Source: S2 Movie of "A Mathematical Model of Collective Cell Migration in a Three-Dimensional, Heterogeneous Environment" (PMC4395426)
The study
The authors build a force-based computer model (adhesion, repulsion, migration, random fluctuation) of border cell migration in the Drosophila ovary, and compare it with live imaging. Border cells are a small group of motile cells that carry two non-motile polar cells among the much larger nurse cells of the egg chamber.

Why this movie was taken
It is a higher-magnification live view of a wild-type cluster in a cultured, dissected egg chamber, used as a biological reference for the model. Membrane-tethered GFP driven by slbo (green; slbo-Gal4, UAS-mCD8-GFP in the methods) marks the border cell edges; the polar cells are not described as labelled. Blue is most likely Hoechst DNA dye, which marks the nuclei of all cells, including the large polyploid nurse cells. Single panel; the oocyte is out of view towards the right. The methods give one image every 5 min, for up to 6 h; the interval is not restated for this file, and no clock or scale bar is given.

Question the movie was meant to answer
How do the cluster and its individual cells behave over time, in position and in arrangement relative to one another?

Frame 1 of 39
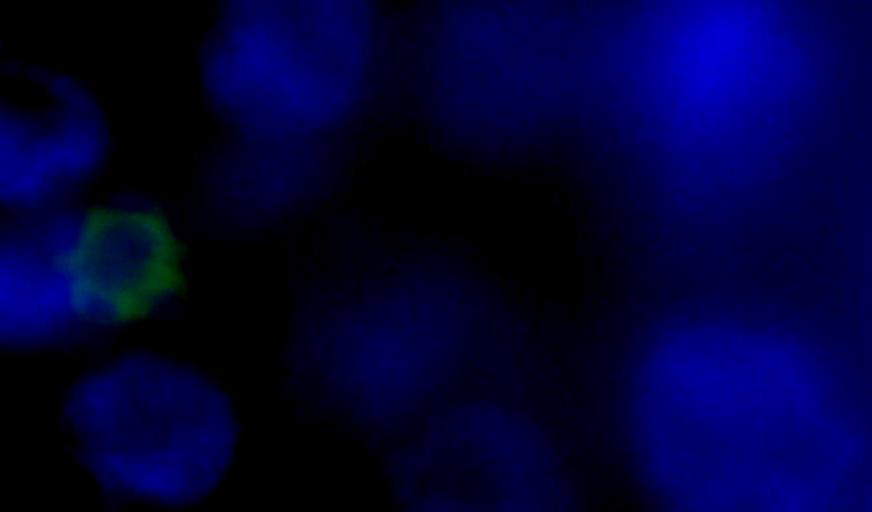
Border cells travel as a small cohesive group through the germline of the Drosophila egg chamber, and here the cluster lies among the anterior nurse cells with most of the route to the oocyte still ahead. From other work, the two polar cells secrete the JAK/STAT ligand Unpaired, which makes neighbouring follicle cells motile and slbo-positive. Those cells surround the polar cells, leave the anterior epithelium and squeeze between nurse cells, guided by oocyte-derived ligands for the receptors PVR and EGFR. E-cadherin holds the cluster together and gives it grip on nurse cell membranes, while Rac-driven protrusions pull it forward.

slbo-driven membrane GFP forms a ring around a dim core, which fits motile border cells enclosing unlabelled polar cells, although a border cell nucleus in this plane could also exclude the marker. Short points stud the rim on several sides and no long leading protrusion reaches toward the oocyte, so the cluster looks compact and not strongly polarized. The polyploid nurse cell nuclei, several wider than the whole cluster, show how crowded the path is; the unlabelled cytoplasm between them is not free space. The movie can now test whether the cluster advances steadily and whether its cells keep their places or exchange them.

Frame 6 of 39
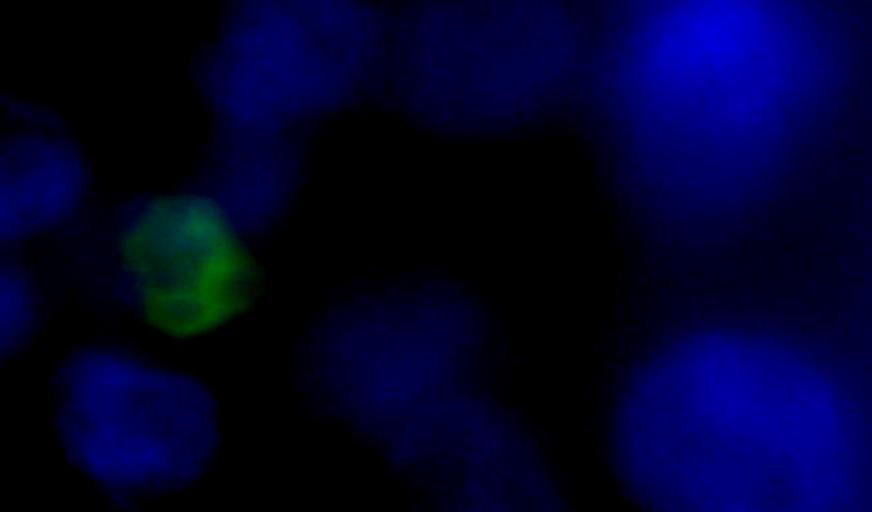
The cluster has begun a steady advance toward the oocyte, covering roughly half its own diameter over five intervals (about 25 min if the 5-min spacing applies). The movement is real migration, because the posterior nurse cell nuclei barely shift while the cluster pulls clear of the anterior ones. Its cells stay together throughout, consistent with strong adhesion between them.

The cluster becomes more polarized than at the start: a border cell bulges from the oocyte-facing side, carrying a small DNA spot that marks it as a cell body, and the front becomes a blunt wedge, although no long, thin protrusion appears in this plane. Rac-driven traction on nurse cell membranes probably powers this, but neither is labelled.

The dim core carries more DNA signal than the rim, so at least part of it is a nucleus, whether of a polar cell or a border cell. It persists until it fills in at the end, while membrane GFP outlines another cell compartment along one flank. The cells may be turning or shifting around the core, but a change in focal plane could look the same, so neighbour exchange is not yet shown.

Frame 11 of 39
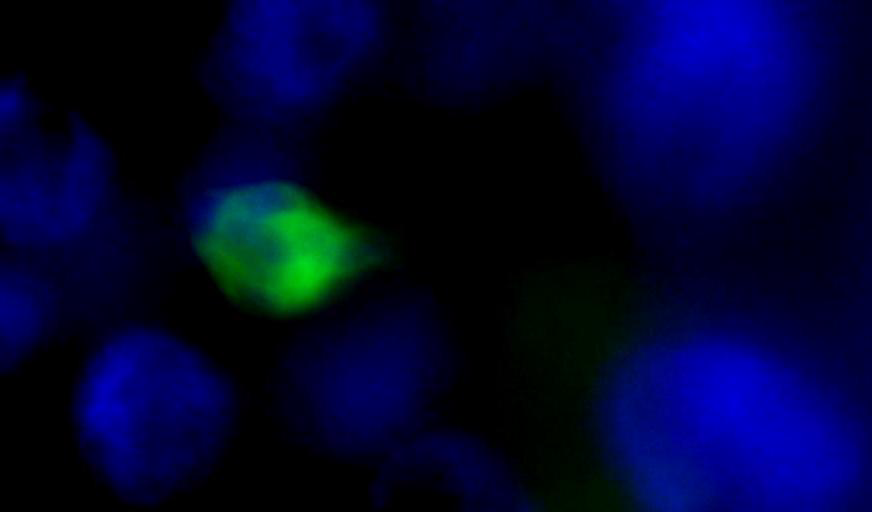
The cluster now travels with a clear leader: one border cell holds the oocyte-facing position and extends a short, tapering protrusion, blunt at some moments and pointed at others. The front reaches out first while the rear barely moves; the rear then follows, and the group advances about two-thirds of its diameter, well beyond the slight drift of the nurse cell nuclei. This sequence suggests that the leader grips the nurse cells and pulls. In other work, PVR/EGFR signalling concentrates Rac activity in such a cell, and tension through E-cadherin suppresses protrusions in followers.

The dim core stays behind the leader, enclosed by membrane GFP, so the basic arrangement looks stable, with no clear leader exchange. Its return when the signal sharpens suggests the earlier filling-in was a focus or intensity effect, not rearrangement. The abrupt overall brightening, with haze appearing elsewhere, is likewise probably imaging rather than increased slbo-driven expression.

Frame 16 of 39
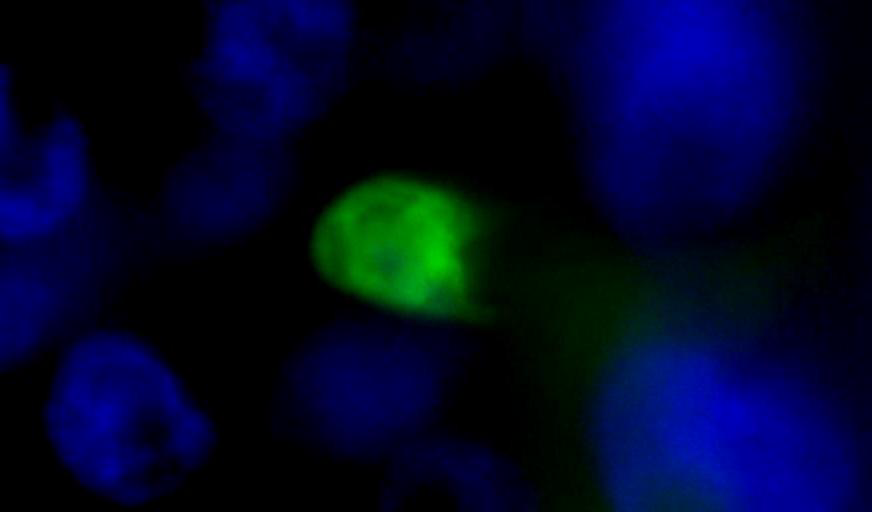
The cluster makes its fastest advance so far, moving nearly one diameter toward the oocyte while the nurse cell nuclei drift slightly the other way. Its rear now keeps pace with the front and rounds up, so the followers are carried along without visible stretching or loss of cells.

The single leading protrusion does not last: it withdraws, the front turns blunt, and two new points then emerge from its flanks, one sharp and one faint, with a notch between them. Traction has probably passed from one site to two, either in neighbouring border cells sharing the lead or in one cell straddling a nurse cell junction.

Inside, the dim area near the rear gives way to several membrane-outlined compartments and a dim spot nearer the front. This weakens my earlier reading of a stable arrangement; the cluster may be rolling, as described in other work, though a focal shift could contribute. Some dim spots may be border cell nuclei, not polar cells.

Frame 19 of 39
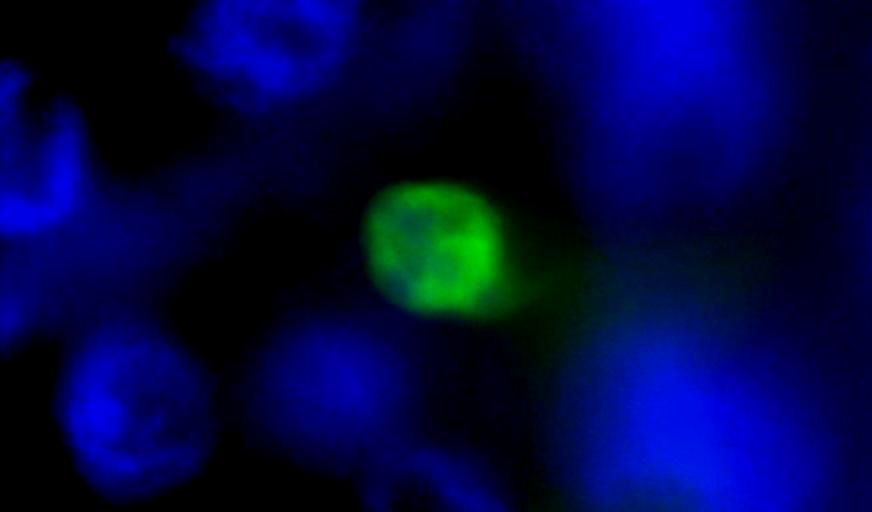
The cluster keeps moving toward the oocyte but more slowly, about a third of its diameter, while its shape resets. The rear advances throughout, whereas the front gains little after the first two intervals, so the group shortens and rounds up. This suggests that the followers are catching up while forward pull weakens. Nurse cell nuclei slide back the other way, but those ahead of the cluster do so as well as its close neighbour, so movement of the whole tissue is at least as likely as local displacement by the passing cluster.

The two flanking protrusions do not share the lead for long. One withdraws and the notch between them fills, leaving a faint extension on the other flank, probably partly out of focus. Probing several routes and keeping one would fit this, but guidance signalling is not visible.

DNA signal returns inside the cluster, so several dim spots are at least partly nuclei. It comes back abruptly in one interval, together with brighter nurse cell nuclei, so the plane of view probably shifted. Two spots in the rear half separate, one ending near the rear flank, as expected if the cluster is turning, although the focal change weakens that reading. Without a polar cell marker, their identity stays open.

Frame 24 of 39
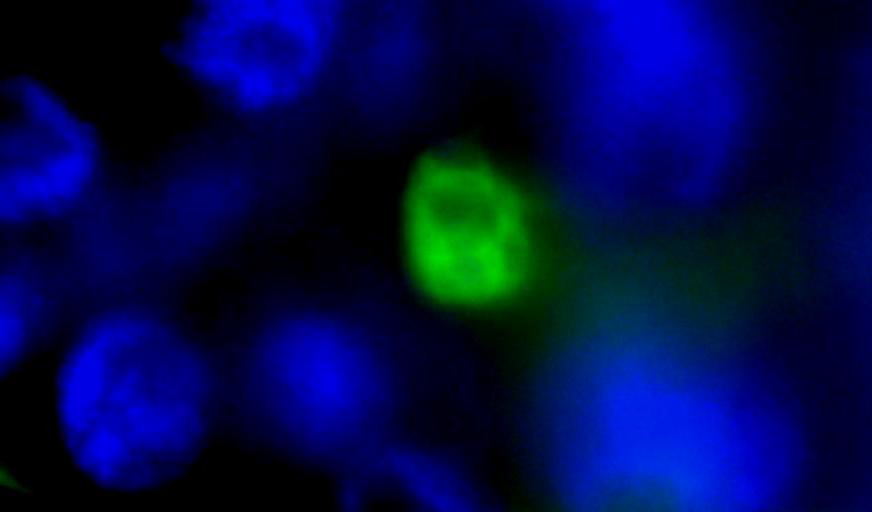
The cluster is creeping toward the oocyte while its visible contents change. It gains only about a fifth of its diameter, with a slight sideways shift; the nurse cell nuclei again drift the other way, so the gain relative to them is nearer a third. Front and rear advance by similar amounts, but the group becomes longer across its path than along it. No strong leader emerges; only a faint extension wavers at the front flank. The border cells are probably exploring or meeting resistance between the nurse cells, rather than pulling in one direction.

The DNA-bearing spot at the rear flank is lost from that edge. A dim compartment then appears nearer the rear middle and ends as a broad, enclosed core, while a small, weakly labelled bump containing faint DNA signal rises on the side. This order could fit a turn carrying cells from rear to flank, and in other work rotating clusters do advance more slowly (PMC5382290). However, DNA signal fades from almost the whole cluster over the same frames while the nurse cell nuclei stay bright, so a shift of the cluster relative to the focal plane explains the lost spot at least as well, and rolling is not shown. The bump could be a border cell coming into view or an exposed polar cell.

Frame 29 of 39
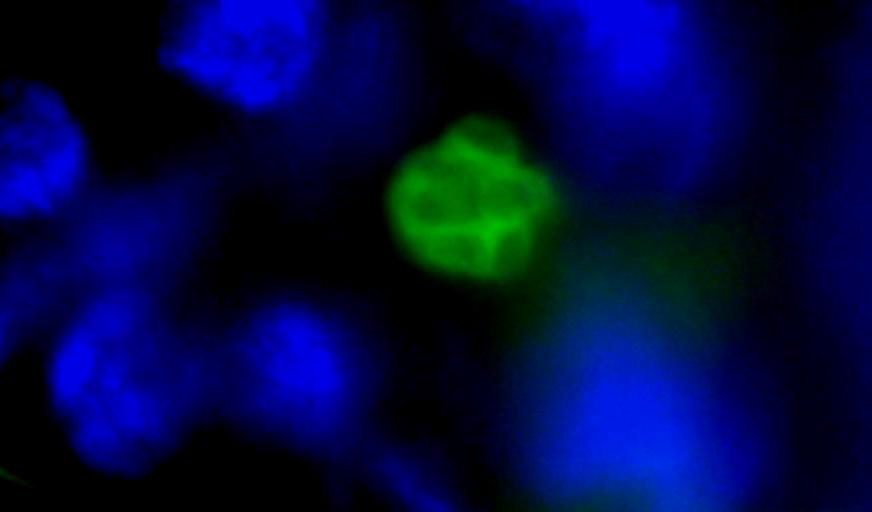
The cluster swells forward and slides sideways without real forward progress. The front reaches about 15% of the cluster's diameter toward the oocyte, but the rear slips back by nearly as much along with the drifting nurse cells, so the group lengthens along its route while its centre stays level. Its main displacement is lateral: it moves about a fifth of its diameter toward the side bearing the bump, more than it does along the route. It may be following a different gap between the nurse cells, although their membranes are not labelled. A faint front extension fills out into a blunt bulge containing some DNA signal, so a cell body, not just a thin protrusion, now occupies the front; it is probably a border cell regaining traction.

The side bump grows into a rounded, membrane-outlined compartment. Its mCD8-GFP makes a border cell more likely than the exposed polar cell I had considered.

Border cell membranes also meet at a Y-shaped junction, separating two flank compartments from the core. This junction persists through several frames, so neighbours mostly hold their contacts while the outer cells bulge, and rolling is not evident. It appears just as a nurse cell nucleus abruptly changes outline, so a focal shift probably revealed some of these contacts.

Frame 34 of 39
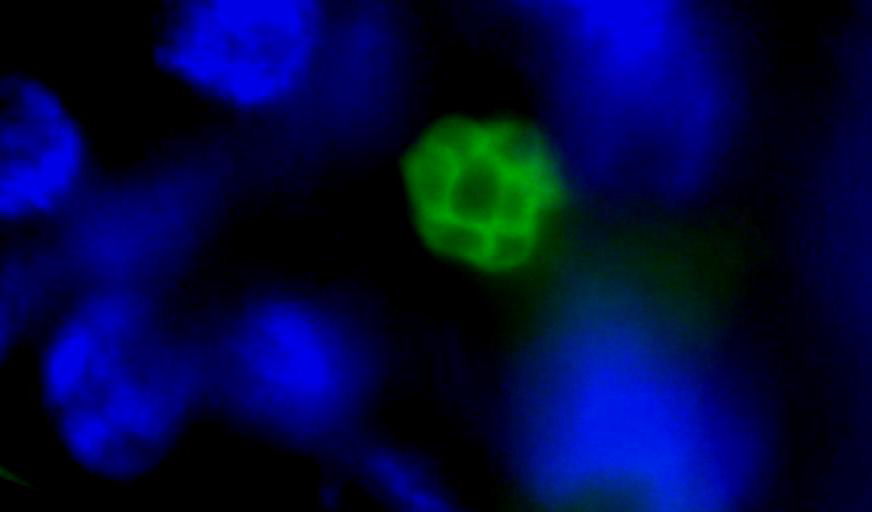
The cluster nearly stalls and becomes compact: its rear moves up by about a tenth of its diameter while the front gains even less, so the group gives back part of the lengthening I described last time. The front border cell, which contains DNA signal, changes from a rounded bulge to a short point aimed toward the oocyte, then largely draws back within one interval. It is probably still probing between the nurse cells without gaining lasting traction. The cluster also edges a little further toward the same side, by less than a tenth of its diameter, and the nurse cell nuclei now drift back much more slowly.

The side bump sinks back into the outline, and the cells settle into a rosette. Membrane GFP outlines border cells around one dark core, and the two flank compartments keep their shared wall throughout, so neighbours hold their places and rolling is not evident. The core is darker than the surrounding cells, which fits an unlabelled polar cell, although no polar cell marker confirms this and its partner may lie outside the plane. Sharper focus probably contributes to the clearer boundaries; the brief overall dimming affects other signal too, so it does not indicate lost slbo expression.

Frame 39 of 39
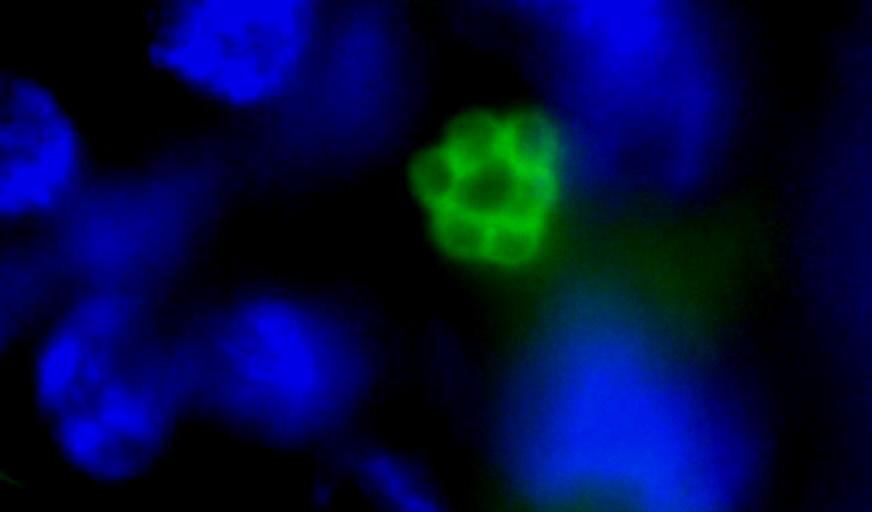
The cluster ends the movie stalled but still cohesive, with front and rear only wavering. It gains about a tenth of its diameter relative to the nurse cells, roughly half from its own creep and half from their slow backward drift, and it swings slightly sideways before mostly returning. A border cell on the front flank swells outward over several frames, then draws back, another reach without lasting traction. DNA signal there merges with that of the adjoining nurse cell nucleus, so it cannot be assigned to the border cell alone.

The outline turns lobed at the last frame as the rear cell rounds up between two notches, perhaps through cortical contraction. It stays attached, and about six membrane-outlined compartments still surround the dark core. The core changes shape but keeps its central place, and the paired flank cells remain neighbours although their wall blurs midway, so no rolling is evident here. In other work, border cell clusters on average migrate faster at first and slower later, and a recent model attributes the slowing near the oocyte to saturated guidance receptors (PMC13128136). The slow phase may therefore be normal; crowding between the large nuclei ahead, weakened guidance or declining health in culture could also contribute, and the movie cannot separate them.

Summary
Border cells migrate between nurse cells as one adherent group. From other work, E-cadherin provides cohesion and grip, Rac drives protrusion, and oocyte signals guide the cells. At the assumed 5-min interval, the movie spans about 190 min; the companion wild-type movie carries a clock stepping 3 min, so the times here could be shorter. The compact, many-pointed cluster of frame 1 polarizes by frame 6 (25 min), and by frame 11 (50 min) one border cell leads with a tapering protrusion. The fastest advance follows, to frame 16 (75 min), as the leader's protrusion withdraws and two flanking points emerge. By frame 19 (90 min) the cluster has covered more than two of its own diameters, about 85% of its total advance, and has rounded up. It then creeps while its visible contents change (frames 19–24, 90–115 min). By frame 29 (140 min) the front reaches again, but the rear slips back and the main displacement is sideways, about a fifth of a diameter. The cluster ends nearly stalled as a lobed rosette (frame 39, 190 min), with border cells around a dark core. Most nurse cell nuclei drift the opposite way, those ahead by half to one cluster diameter in all, so the image understates the advance by roughly a fifth or more. No cell visibly leaves the cluster.

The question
The movie answers this partly. Collective position is clear: the cluster stays together, advances quickly to frame 19, then slows, shifts sideways and nearly stalls by frame 39. Individual behaviour is less clear. One border cell leads at frame 11, with the dim core behind it in the rear half; its protrusion does not last, and later reaches at the front do not restore fast movement. Interior compartments change between frames 11 and 24, as rolling would produce, but DNA signal inside the cluster also returns and then fades, so a focal shift is at least as good an explanation. From frame 29 to 39, the paired flank cells remain neighbours and the core stays near the centre, so late arrangement is mostly stable. Without a polar cell marker, tracked nuclei or depth information, the movie cannot prove rolling or neighbour exchange, or show both polar cells' positions.

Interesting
1. Loss of the clear leader and rounding up come before the long slow phase (frames 11–19). In other work clusters on average slow in the later part of the route, and a model attributes this to guidance-receptor saturation near the oocyte (PMC13128136); tighter passage could also contribute. I am confident of the order, not the cause. A Rac activity sensor with nurse cell membrane labelling, or Rac photoactivation at the front during the stall, could test it.

2. Nurse cell nuclei move opposite to the cluster, most strongly ahead of it and mainly between frames 11 and 29; the drift falls sharply once the cluster stalls. Border cell traction may displace the germline, but the drift continues through frames 24–29, when the cluster's centre gains almost nothing, and nuclei behind it move too, so whole-tissue movement, perhaps from oocyte growth, is also possible. My confidence in a mechanical link is low. Mapping nurse cell displacement with distance from the cluster, with and without border cell migration, would separate these.

3. Diffuse GFP-channel signal lies ahead of the cluster from frame 7 onward. It appears in the same frame as the cluster's abrupt brightening, when the cluster is still more than a diameter away, and dims with it at frames 10 and 32, so its onset is probably an imaging change and a border cell extension is unlikely. In the companion movie the oocyte autofluoresces diffusely in this channel, so out-of-focus autofluorescence is a good candidate, with other slbo-expressing follicle cells possible. Its persistence is clear; its source is uncertain. Three-dimensional imaging and driver-free controls would distinguish them.

